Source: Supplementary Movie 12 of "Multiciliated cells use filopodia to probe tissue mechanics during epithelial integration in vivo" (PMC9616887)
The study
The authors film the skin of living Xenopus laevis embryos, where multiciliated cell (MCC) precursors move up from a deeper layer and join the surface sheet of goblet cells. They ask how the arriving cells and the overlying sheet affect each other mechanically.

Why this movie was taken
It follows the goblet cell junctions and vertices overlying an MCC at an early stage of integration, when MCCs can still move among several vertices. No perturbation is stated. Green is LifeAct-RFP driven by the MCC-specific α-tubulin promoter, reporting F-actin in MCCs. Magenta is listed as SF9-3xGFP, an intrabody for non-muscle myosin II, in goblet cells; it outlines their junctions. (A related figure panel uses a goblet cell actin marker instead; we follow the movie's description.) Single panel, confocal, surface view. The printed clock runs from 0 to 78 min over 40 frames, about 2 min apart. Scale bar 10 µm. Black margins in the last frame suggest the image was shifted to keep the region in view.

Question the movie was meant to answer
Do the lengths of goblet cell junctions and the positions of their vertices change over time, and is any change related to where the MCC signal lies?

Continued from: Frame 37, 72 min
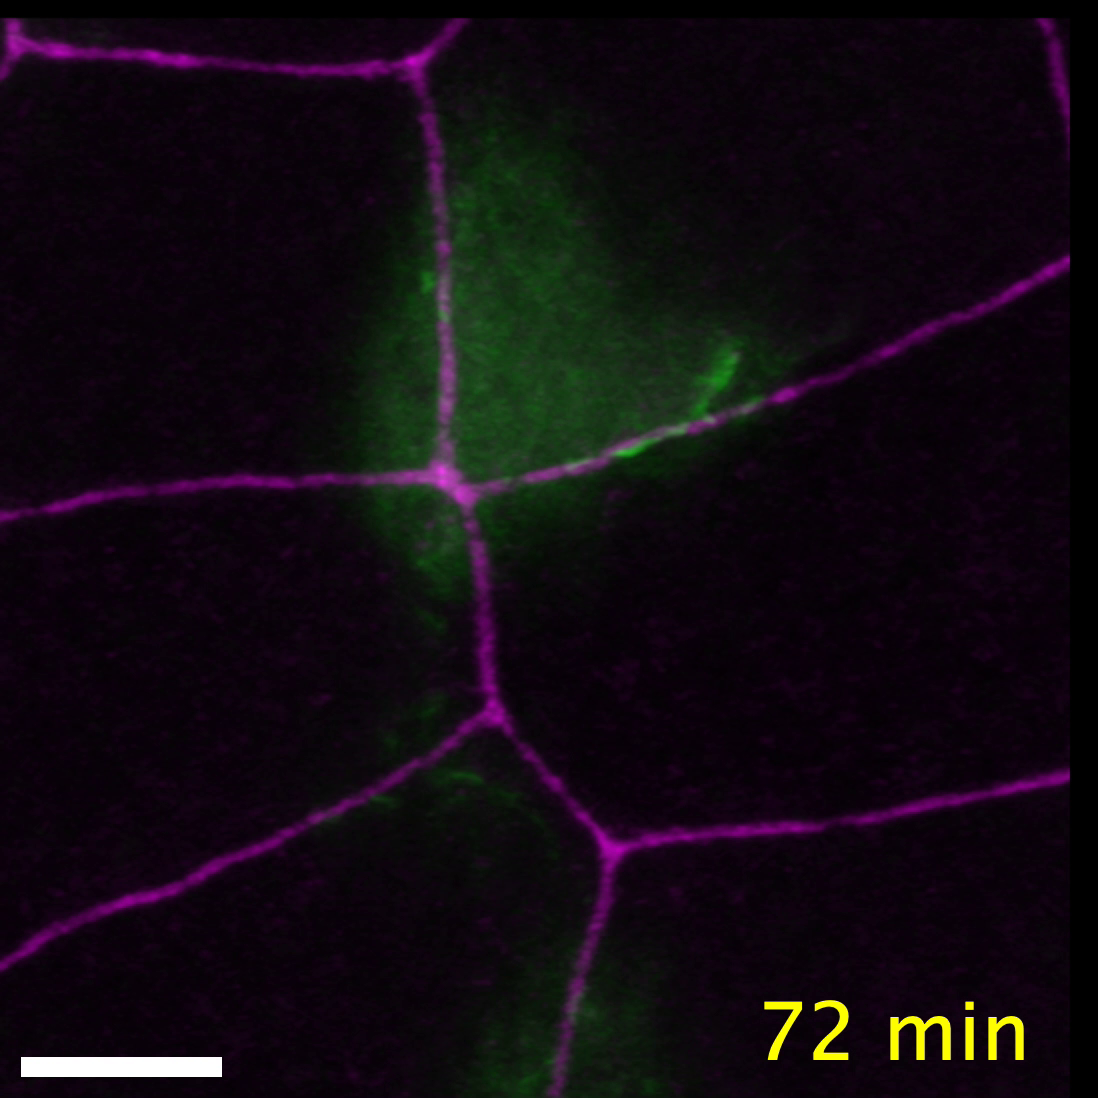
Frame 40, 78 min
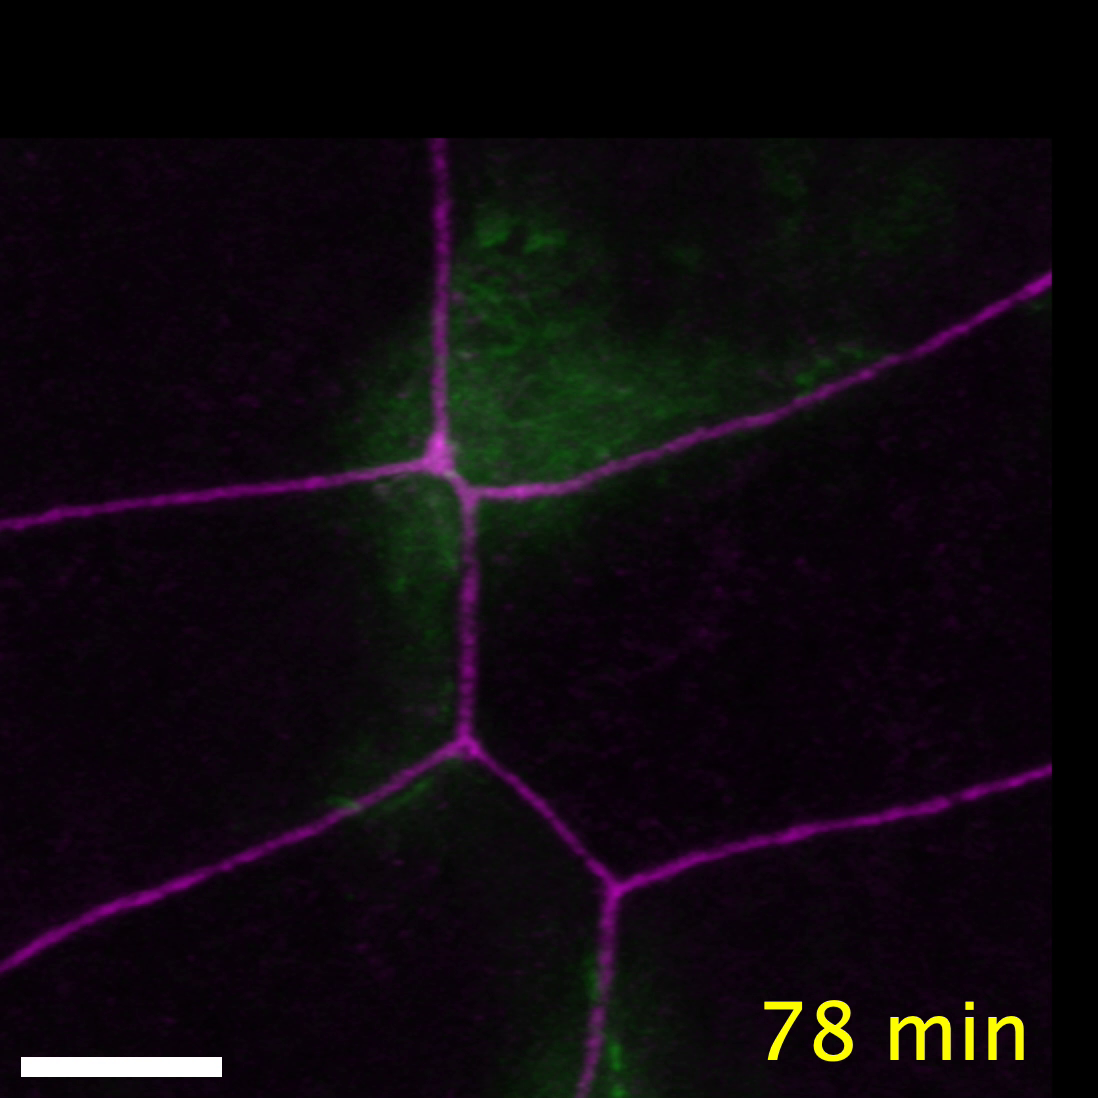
The MCC is reaching back toward the vertex it had released, so the goblet sheet's stretching is no longer explained by lost grip alone. It loses its bright protrusion along the radiating junction by 74 min. Streaks then appear near both ends of the long junction, followed at 76 min by an actin focus about 4 µm short of the shared vertex. By 78 min weak haze runs to that vertex, suggesting that the earlier strand was this cell's probe, though the second MCC remains possible.

The long junction lengthens steadily from about 11 to 12.5 µm and the end junction from 9 to 10, separating the outermost vertices by nearly 3 µm. MCC pushing, elastic relaxation or outward pull by the second MCC could contribute.

Over the movie, the vertices approach and separate reversibly without neighbour exchange or a visible MCC apical opening. Changes often track MCC position, but cause remains unproven.

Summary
Goblet cells form a sealed sheet joined by actomyosin-backed junctions, and an MCC beneath it probes their vertices with actin-rich protrusions. From 0 to 6 min the MCC touches one three-cell vertex while the long junction grows from about 7 to 10.5 µm; its LifeAct then fades, yet the junction reaches 12.5 µm by 18 min. Probing resumes by 24 min, and by 30 min the MCC spreads beneath four vertices. From 30 to 46 min these vertices gather. The second junction falls from 5.5 to about 3 µm, the end junction from about 11 to 6–7 µm, and the long one from 14 to 10 µm. The outermost vertices, about 26 µm apart at the start, are about 18 µm apart by 52 min. The MCC then shifts toward the paired vertices and withdraws its trailing edge. By 78 min the end junction has regrown to 10 µm and the long one to 12.5 µm, while the paired vertices remain 2–2.5 µm apart. No neighbour exchange or MCC apical opening is seen.

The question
Partly. Junction lengths and vertex positions clearly change: compare 0, 36, 52 and 78 min. The best link to MCC position comes at 30–46 min, when the three junctions above it shorten while, to 36 min, radiating ones barely change. It also shows in reverse: the end junction regrows from 52 min after the MCC leaves it, and the long one regrows from 8.5 to 11 µm between 62 and 72 min as the MCC's edge withdraws from its vertex, while the second junction, still above the MCC, stays short. The match is imperfect. The early lengthening begins beside LifeAct but continues as it fades, and the far side of the same goblet cell lengthens by about 2 µm at 2–6 min. The long junction also regrows at 48–50 min with the MCC still beneath it, and again stretches at 74–78 min as the MCC reaches back. This is mainly one MCC without perturbation or force measurement, so pulling, pushing and goblet contractility cannot be separated.

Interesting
1. Another closely spaced goblet vertex pair, 2.5 µm apart at 0 min, looks almost merged at 12 min and is about 3 µm apart at 36 min and nearly 5 at 46, with the same neighbours. A second MCC's LifeAct flickers beside it until about 6 min and is gone by 10–12 min, so the approach overlaps with MCC contact and the separation follows its loss. That resembles the main cluster, but is one case. Moderately sure of the lengths, unsure of the link, since an MCC could lie below focus. Test: deep z-stacks, and sheets depleted of MCCs.

2. The paired vertices above the MCC stay close from 42 min without exchanging, while other junctions regrow. Their short junction carries dense myosin from about 48 min, whereas the end junction's myosin roughly doubles per length as it shortens and falls back as it regrows. In other work MCCs anchor at high-order vertices (PMC12274442), so the MCC may hold a near-four-cell site suited to insertion; compaction alone could explain the dense myosin. The persistence is clear, the cause a guess. Test: laser-cut this junction, or ablate the MCC and watch for regrowth.

3. MCC actin bundles often run along goblet junctions (24, 46 and 52 min), so junctions may guide protrusions. Fairly sure of the alignment, unsure of guidance. Test: compare protrusion angles with chance, then disrupt goblet adhesion in mosaics.

